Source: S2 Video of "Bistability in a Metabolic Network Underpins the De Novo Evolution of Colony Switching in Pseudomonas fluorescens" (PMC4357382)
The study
The authors examine strain 1B4, a laboratory-evolved P. fluorescens SBW25 derivative with a point mutation in carB (a pyrimidine and arginine biosynthesis gene). Its populations contain both capsulated (Cap+) and noncapsulated (Cap-) cells, and the authors ask how the two states arise.

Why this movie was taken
To follow capsule state live in single cells and their descendants. The strain, 1B4-CAP-GFP, carries gfpmut3 fused to the region upstream of pflu3655, next to the capsule biosynthesis genes; GFP fluorescence reports the Cap+ state, and Cap- cells do not fluoresce. The founder is one Cap+ cell on an agarose pad made with King's Medium B, under a coverslip. Two views of the same field, unlabelled in the frames: left, GFP fluorescence (shown in grey); right, phase contrast. 100x objective. The caption gives one image every 10 min over 4 h (25 frames); no clock or scale bar is printed.

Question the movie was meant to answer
As a single Cap+ cell grows into a microcolony, what happens to the capsule reporter signal in the founder and its descendants, and when?

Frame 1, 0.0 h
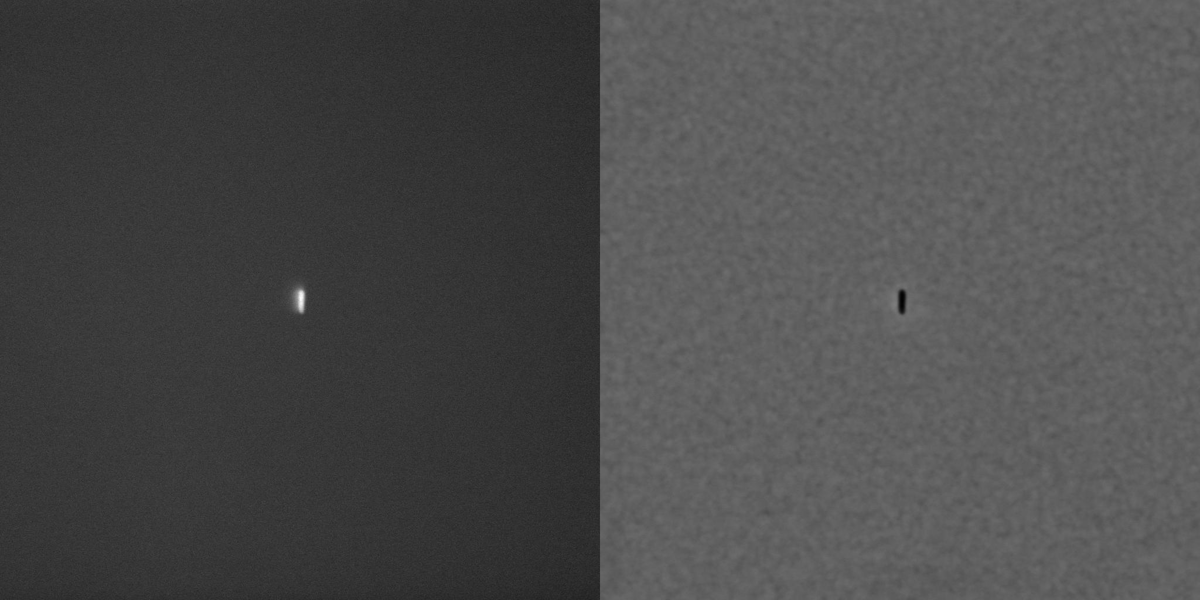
The founder is a single Cap+ cell that has been expressing its capsule-locus reporter: one short rod, alone in the field, whose phase-dark body coincides with a strong GFP signal. It shows no clear constriction, so it is probably early in its division cycle. The capsule, a polysaccharide coat around the envelope, is not itself visible here; GFP stands in for it.

In 1B4, the carB mutation affects carbamoyl phosphate synthase, which supplies a precursor for both pyrimidines and arginine. Every cell carries this mutation, yet only some are capsulated, so the genotype probably biases a switch whose outcome differs between cells. How metabolism reaches that switch is the study's question, and this movie can address only its timing and inheritance.

On nutrient-rich King's B agarose, the rod should elongate and divide, passing its cytoplasmic GFP to both daughters. GFPmut3 is generally stable, so its brightness integrates past expression. If the promoter stays active, synthesis can offset dilution by growth; if it shuts off, fluorescence should roughly halve with each doubling, and a descendant could glow after expression stops. Bleaching could also dim cells, so differences between sisters will be more telling than overall fading. This single frame shows accumulated GFP, not whether the promoter is still firing.

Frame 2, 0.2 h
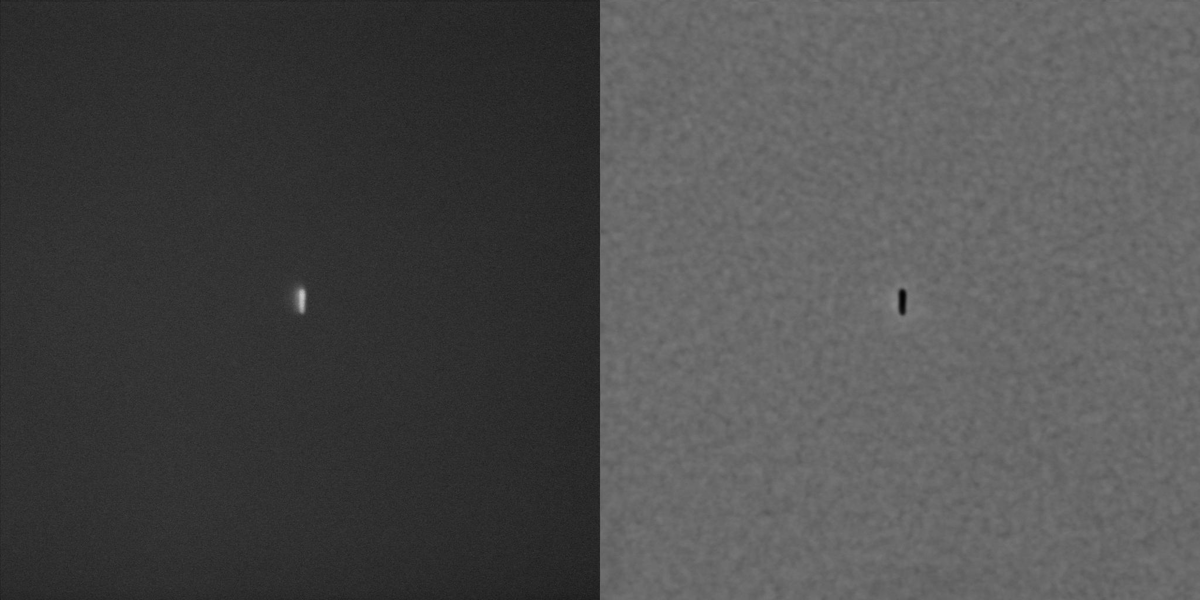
The founder is still a single undivided rod without a constriction, and it is growing, but slowly: it has lengthened by about a tenth in ten minutes, a pace that would double it in roughly 70 minutes. It is probably adjusting to the pad after transfer.

Its GFP signal has dropped to a little under four-fifths of the starting level, but this is weak evidence that the capsule promoter has shut off. Dilution can lower a stable protein's concentration only as fast as the cell's volume increases, and this much growth should have left about nine-tenths. Rapid GFP breakdown would be unexpected for gfpmut3. The cell-free agar has also darkened in the same view, so photobleaching from the first exposure, or a change in illumination or display scaling, is the likelier cause of the rest. The founder remains clearly GFP-positive, so it still carries the reporter made in its Cap+ state; whether it is still making more cannot yet be told.

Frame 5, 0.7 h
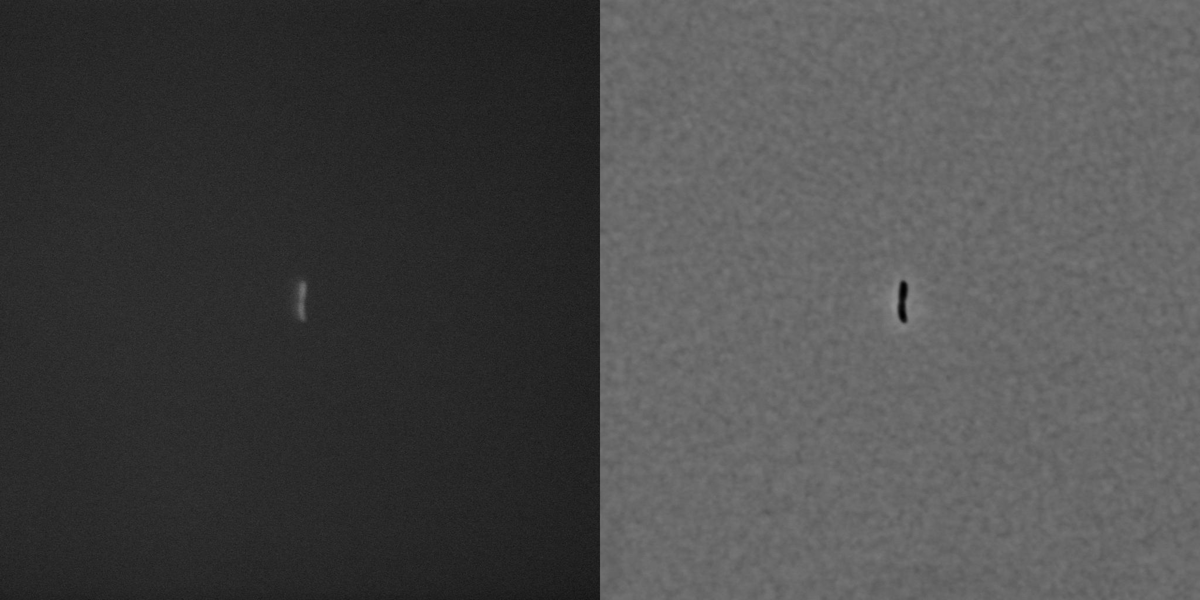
The founder accelerates out of its slow start, lengthening by about two-thirds in 30 minutes, with the largest gain, about a quarter, in the last ten. It is probably nearing its first division: the rod bends near its middle, where the GFP signal is also slightly weaker, as expected if a septum is forming. Separation into two daughters is not yet visible.

The capsule reporter fades stepwise as the cell elongates, and now dilution can explain much of the loss. With no new GFP, a rod two-thirds longer at constant width should keep about 60% of its starting concentration. The signal above background falls further, to about 45%, and the light summed over the whole cell drops by about a quarter, which dilution alone cannot do; bleaching or weaker illumination probably contributes. New synthesis is evidently not keeping pace with these losses, which fits reduced promoter activity but does not prove shutdown. Both halves retain similar GFP, so the prospective daughters should inherit comparable amounts.

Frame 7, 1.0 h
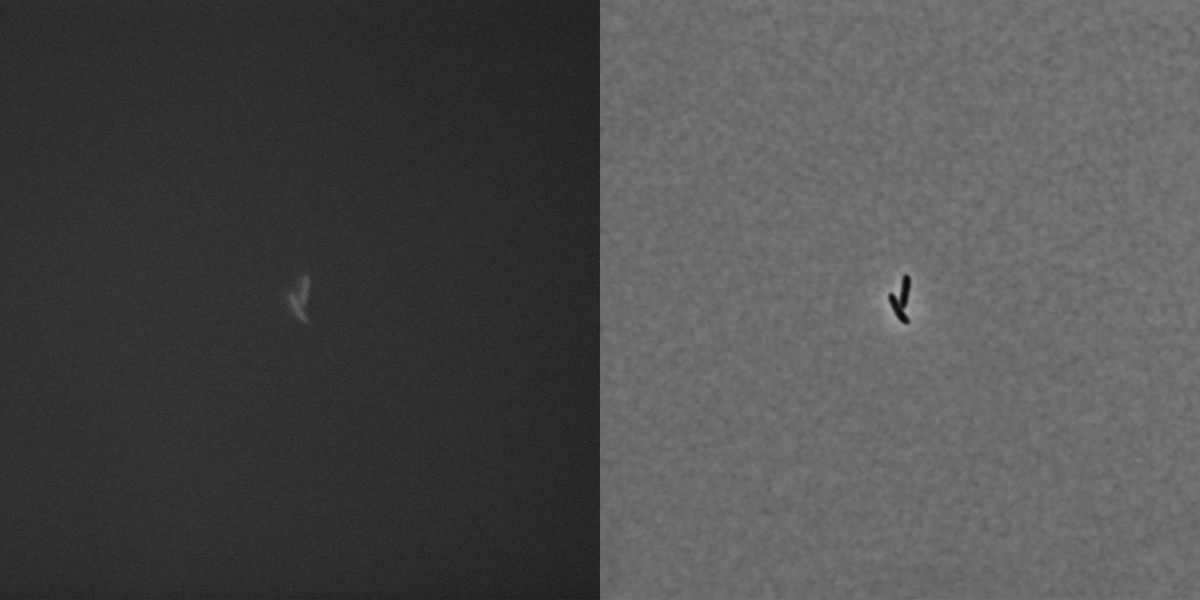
The founder completes its first division, and its two daughters grow quickly. By 0.8 h the rod has folded sharply at its constricted middle. By 1.0 h the halves are separate rods, and the new pole of one has slipped along its sister's flank. Elongation against friction from the agar and coverslip probably buckled the pair at its weak septal joint and then pushed the daughters past each other, a first step toward side-by-side packing.

Their combined size has risen about 1.6-fold in 20 minutes, so the slow start is over. Growth at this rate should cut a stable, unreplenished GFP to roughly 60% of its concentration. The reporter falls no faster than that, to about 70%, and the total light from the pair no longer drops but holds or rises slightly. Dilution is therefore sufficient to explain the fading here, and the remainder includes the weak fluorescence any cell gives plus, possibly, some continued synthesis. Both daughters keep similar, faint GFP: they share the founder's inheritance about evenly, and neither stands out as re-expressing the capsule promoter.

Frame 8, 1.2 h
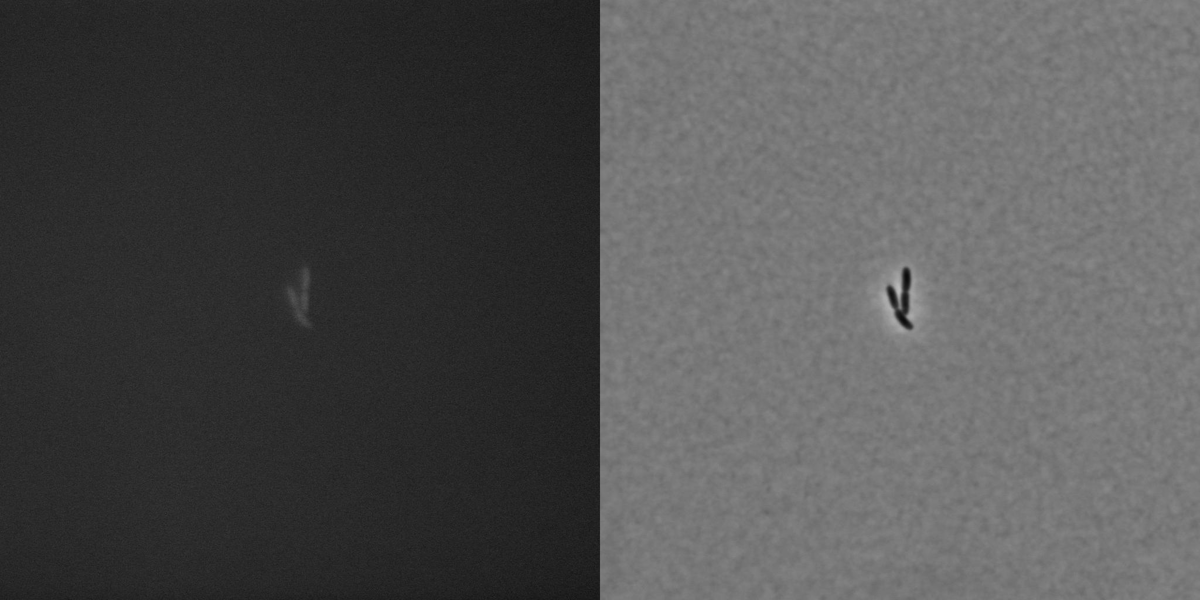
Both daughters have begun their second division almost in step, and the lineage is now four cells or nearly separated cell compartments. Each rod has a sharp constriction near its middle, and one is folded at that joint, beside its sister's pole. Combined length is up by about a third in ten minutes, so growth remains fast. Two divisions so close together suggest that the founder's first division was delayed by the lag, leaving replicated chromosomes ready for rapid partitioning; that is a guess, since DNA is not labelled.

The capsule reporter fades a little further, and all four compartments retain a similar faint signal. Growth of this size would leave a stable, unreplenished GFP at about three-quarters of its concentration, which roughly matches the decline, although the agar background also dims slightly. Inherited GFP is therefore probably being shared out with little replacement. No branch of the lineage yet shows renewed promoter activity, and residual fluorescence does not establish that these cells are still making capsule.

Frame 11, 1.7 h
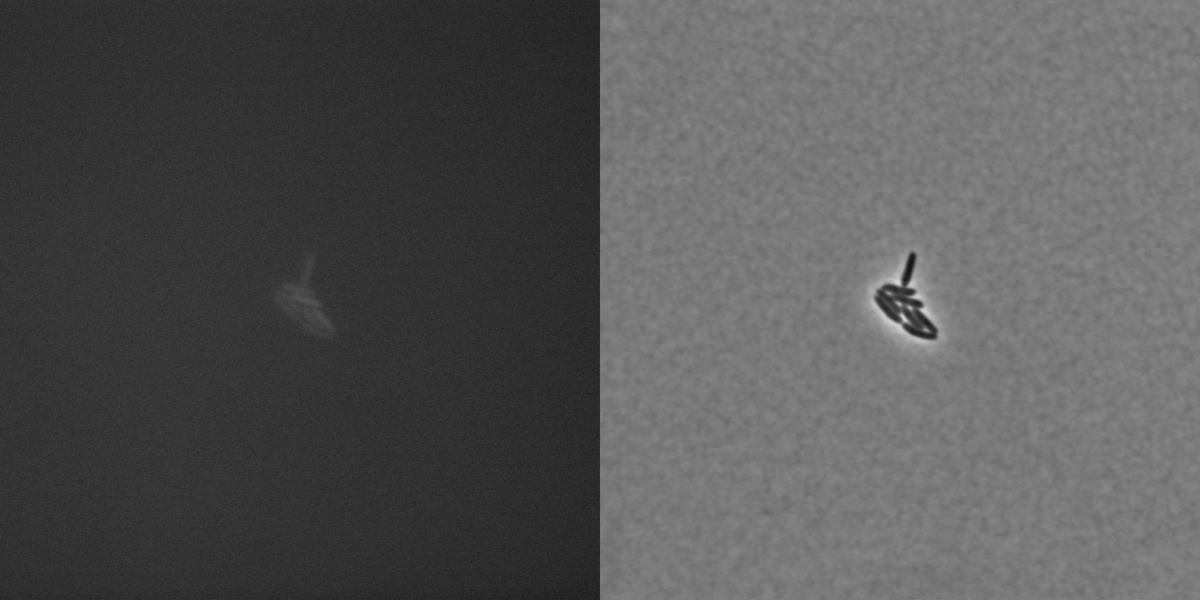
The lineage completes roughly a third round of division, going from four cells to about eight in 30 minutes, while combined cell length rises faster, about 2.5-fold, so the new cells are longer than their parents. The cells also begin to form a microcolony. By 1.3 h the second-round daughters have slid alongside one another. The outermost cell then divides at a bent joint, and by 1.7 h its inner daughter has probably swung across the end of the cluster, leaving its sister protruding. Elongation, confinement under the coverslip and cell-to-cell adhesion could together favour this packing.

The reporter no longer fades evenly. At 1.3 h all four cells are alike, but by 1.5 h one inner rod is brightest, and at 1.7 h two rods lying nearly end to end, probably its daughters, shine about 1.5 to 2 times as brightly as most others. Their signal has held roughly steady since 1.3 h despite fast growth, so this branch probably kept making GFP or briefly resumed. Stacking is unlikely, since both rods lie flat beside neighbours of similar phase darkness; blurred light from neighbours adds only part of the excess. Elsewhere, including the protruding rod, the signal falls about as dilution predicts, with no sign of renewed synthesis.

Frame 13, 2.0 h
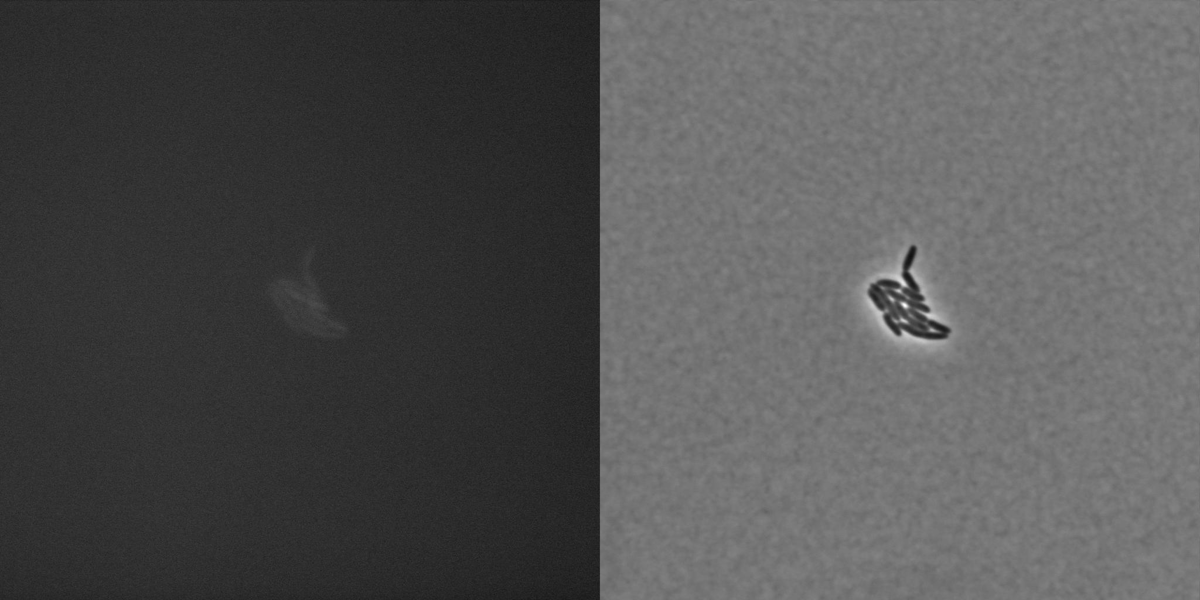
The lineage is well into its fourth round of division, rising from about eight cells to roughly a dozen or more, with most new constrictions appearing in the last ten minutes. The protruding rod shows the sequence clearly: it lengthens and bends slightly by 1.8 h, then by 2.0 h has become two daughters hinged at an angle, the inner one tilting down along the cluster's edge. Their combined length is about 1.4 to 1.5 times the mother's and the colony gains a similar fraction in area, so doubling now takes 35 to 40 minutes. The packed cells divide too.

The brighter branch persists. Its upper rod divides by 2.0 h, and both daughters stay nearly twice as bright as the typical colony cell, showing that the higher GFP level is inherited. The branch no longer holds its level but fades as it grows, so its synthesis has probably slowed and its GFP is now being diluted. The other cells fade a little further, as dilution predicts; they are now so faint that autofluorescence could supply much of their signal. Growth alone would by now have cut the founder's GFP by more than tenfold. The two exposed daughters, where overlapping light is least confusing, show no renewed promoter activity.

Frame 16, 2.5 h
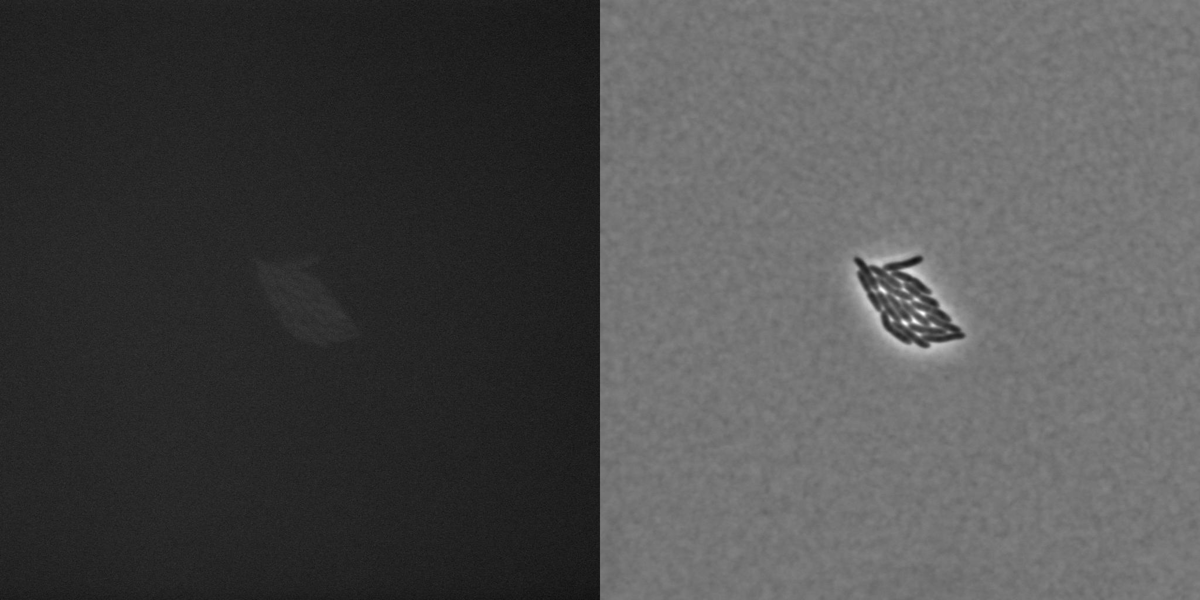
The microcolony keeps growing as one packed sheet, from about a dozen cells to probably twenty or more, while its rods line up along a shared axis. By 2.2 h the inner hinged daughter has folded into this array. Its exposed sister swings progressively toward the colony edge, and at the opposite corner a rod is pushed outward by 2.3 h. Growth pressure between confined neighbours, perhaps with adhesion, could drive both the alignment and the expulsion.

The exposed rod lengthens about 1.5-fold and shows a slight waist by 2.5 h; the colony's area rises about 1.7-fold. Doubling therefore takes about 40 to 45 minutes, with no clear change from the previous interval.

The brighter branch loses its distinction. At 2.2 h its two interior rods still stand out, at up to nearly twice the colony's typical signal; by 2.3 h the contrast is weak, and by 2.5 h the reporter is a faint, nearly even haze. Dilution of GFP made earlier, without further synthesis, would produce this convergence. The lineage has thus reached a GFP-negative state in two steps, most cells first and this branch later, and no stable Cap+ sublineage remains.

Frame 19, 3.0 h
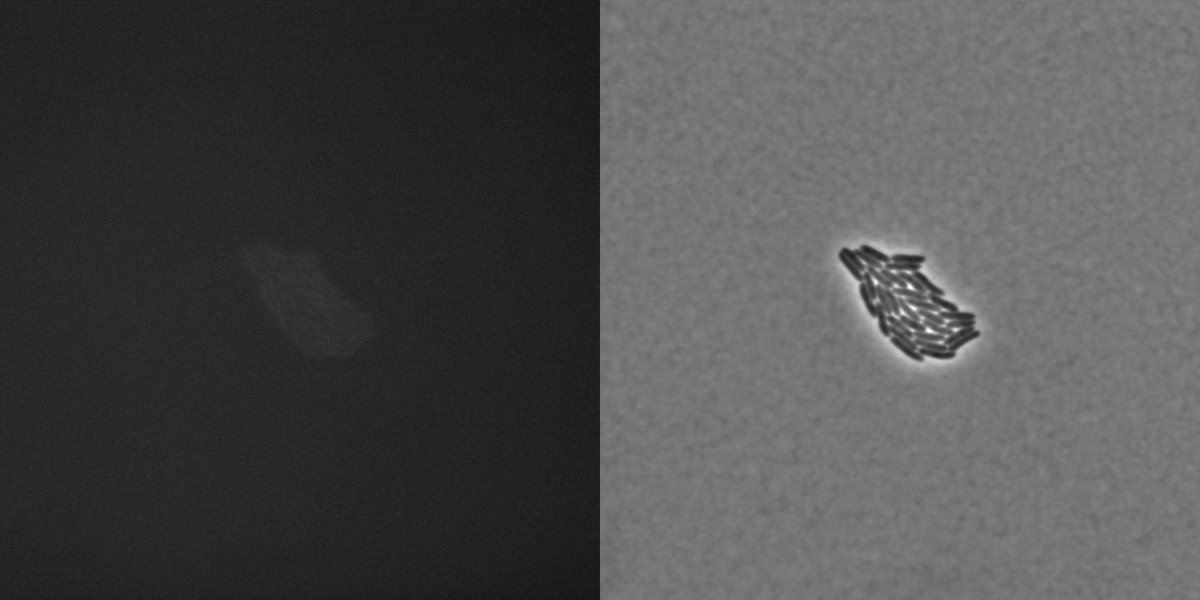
The microcolony keeps dividing and expands about 1.65-fold, to probably 30 or more cells. Doubling therefore stays near 40 to 45 minutes, with no visible slowing from crowding. The exposed rod has split by 2.7 h, and its daughters are drawn down along the colony edge. By 3.0 h the outer one lies parallel to a neighbour, so the last protruding branch has joined the sheet.

Growth also disrupts the single shared axis. Between 2.7 and 2.8 h the pointed end of the colony opens abruptly into a blunt fan of rods, and small patches of cells now lie at different angles. Elongation probably builds compressive stress until rods buckle or slip past one another.

The capsule reporter remains a barely detectable, even haze, weakening slightly at most. After about five doublings, little founder GFP should remain, so autofluorescence or low basal expression may contribute to this floor. No cell re-brightens, including the newly separated edge cells, so no return to the Cap+ reporter state is evident.

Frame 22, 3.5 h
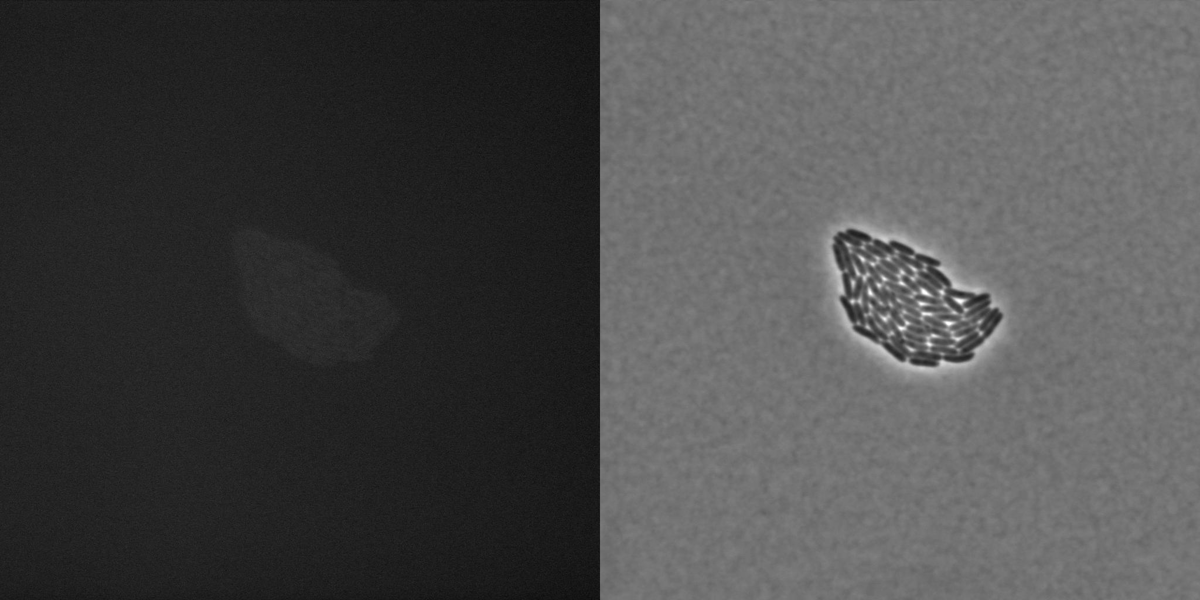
The microcolony keeps growing at an undiminished rate, covering roughly 1.6 times its earlier area and reaching probably 50 to 60 cells, so doubling still takes about 45 minutes. Interior rods remain individually resolved, which shows that the colony is still a single layer and that new cells push neighbours sideways rather than upward.

Most of the gain is in breadth. The narrow end fills out by 3.3 h, as its loosely attached rods become part of the flank. At the opposite end, the fan swings outward, and by 3.5 h a notch opens where it meets the side. Many boundary rods lie along the edge, probably turned by pressure from cells growing behind them.

The capsule reporter stays a faint, even haze, and its small changes track the fluctuating agar. Its contrast has not clearly fallen despite this further growth, which favours autofluorescence or low basal expression over leftover founder GFP. No cell or patch re-brightens, so no Cap+ sublineage has emerged.

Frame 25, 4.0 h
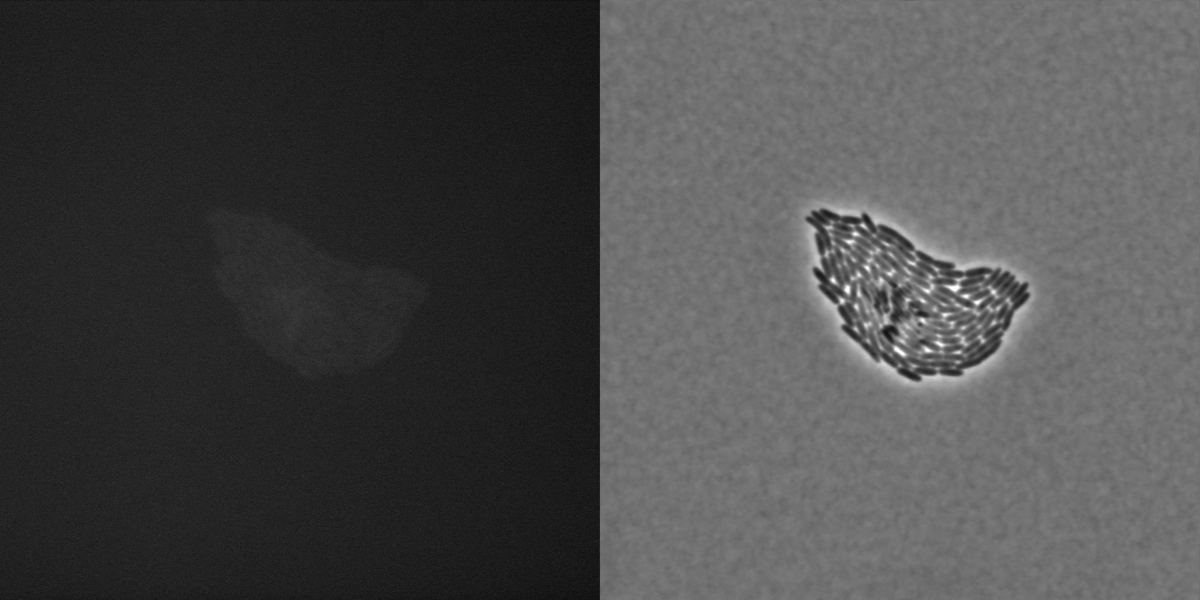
The microcolony begins to outgrow its single layer. At 3.7 h a small dark patch appears among interior rods, and by 4.0 h it has spread into a cluster of short, dark, overlapping profiles. Lysing cells would usually turn pale, so these are more likely rods tilted or squeezed onto their neighbours. Pressure from surrounding growth probably exceeded the hold of agar and coverslip there, where cells cannot easily escape sideways. The sheet still spreads about 1.5-fold, and flank rods and the fan join along a smooth concave edge. Sideways pushing therefore no longer relieves all the growth.

The capsule reporter stays near background. Its one slightly brighter patch, visible from 3.8 h and about 1.5 times its surroundings at 4.0 h, coincides with the overlapping cells, so stacked light explains it better than renewed promoter activity. Over between six and seven doublings, the Cap+ founder has produced a colony that is almost uniformly reporter-negative. This fits early promoter shutdown and dilution in most of the lineage, with later loss in the one branch that stayed brighter near 1.7 h, although early bleaching obscures the exact switching time and capsule loss itself was not imaged.

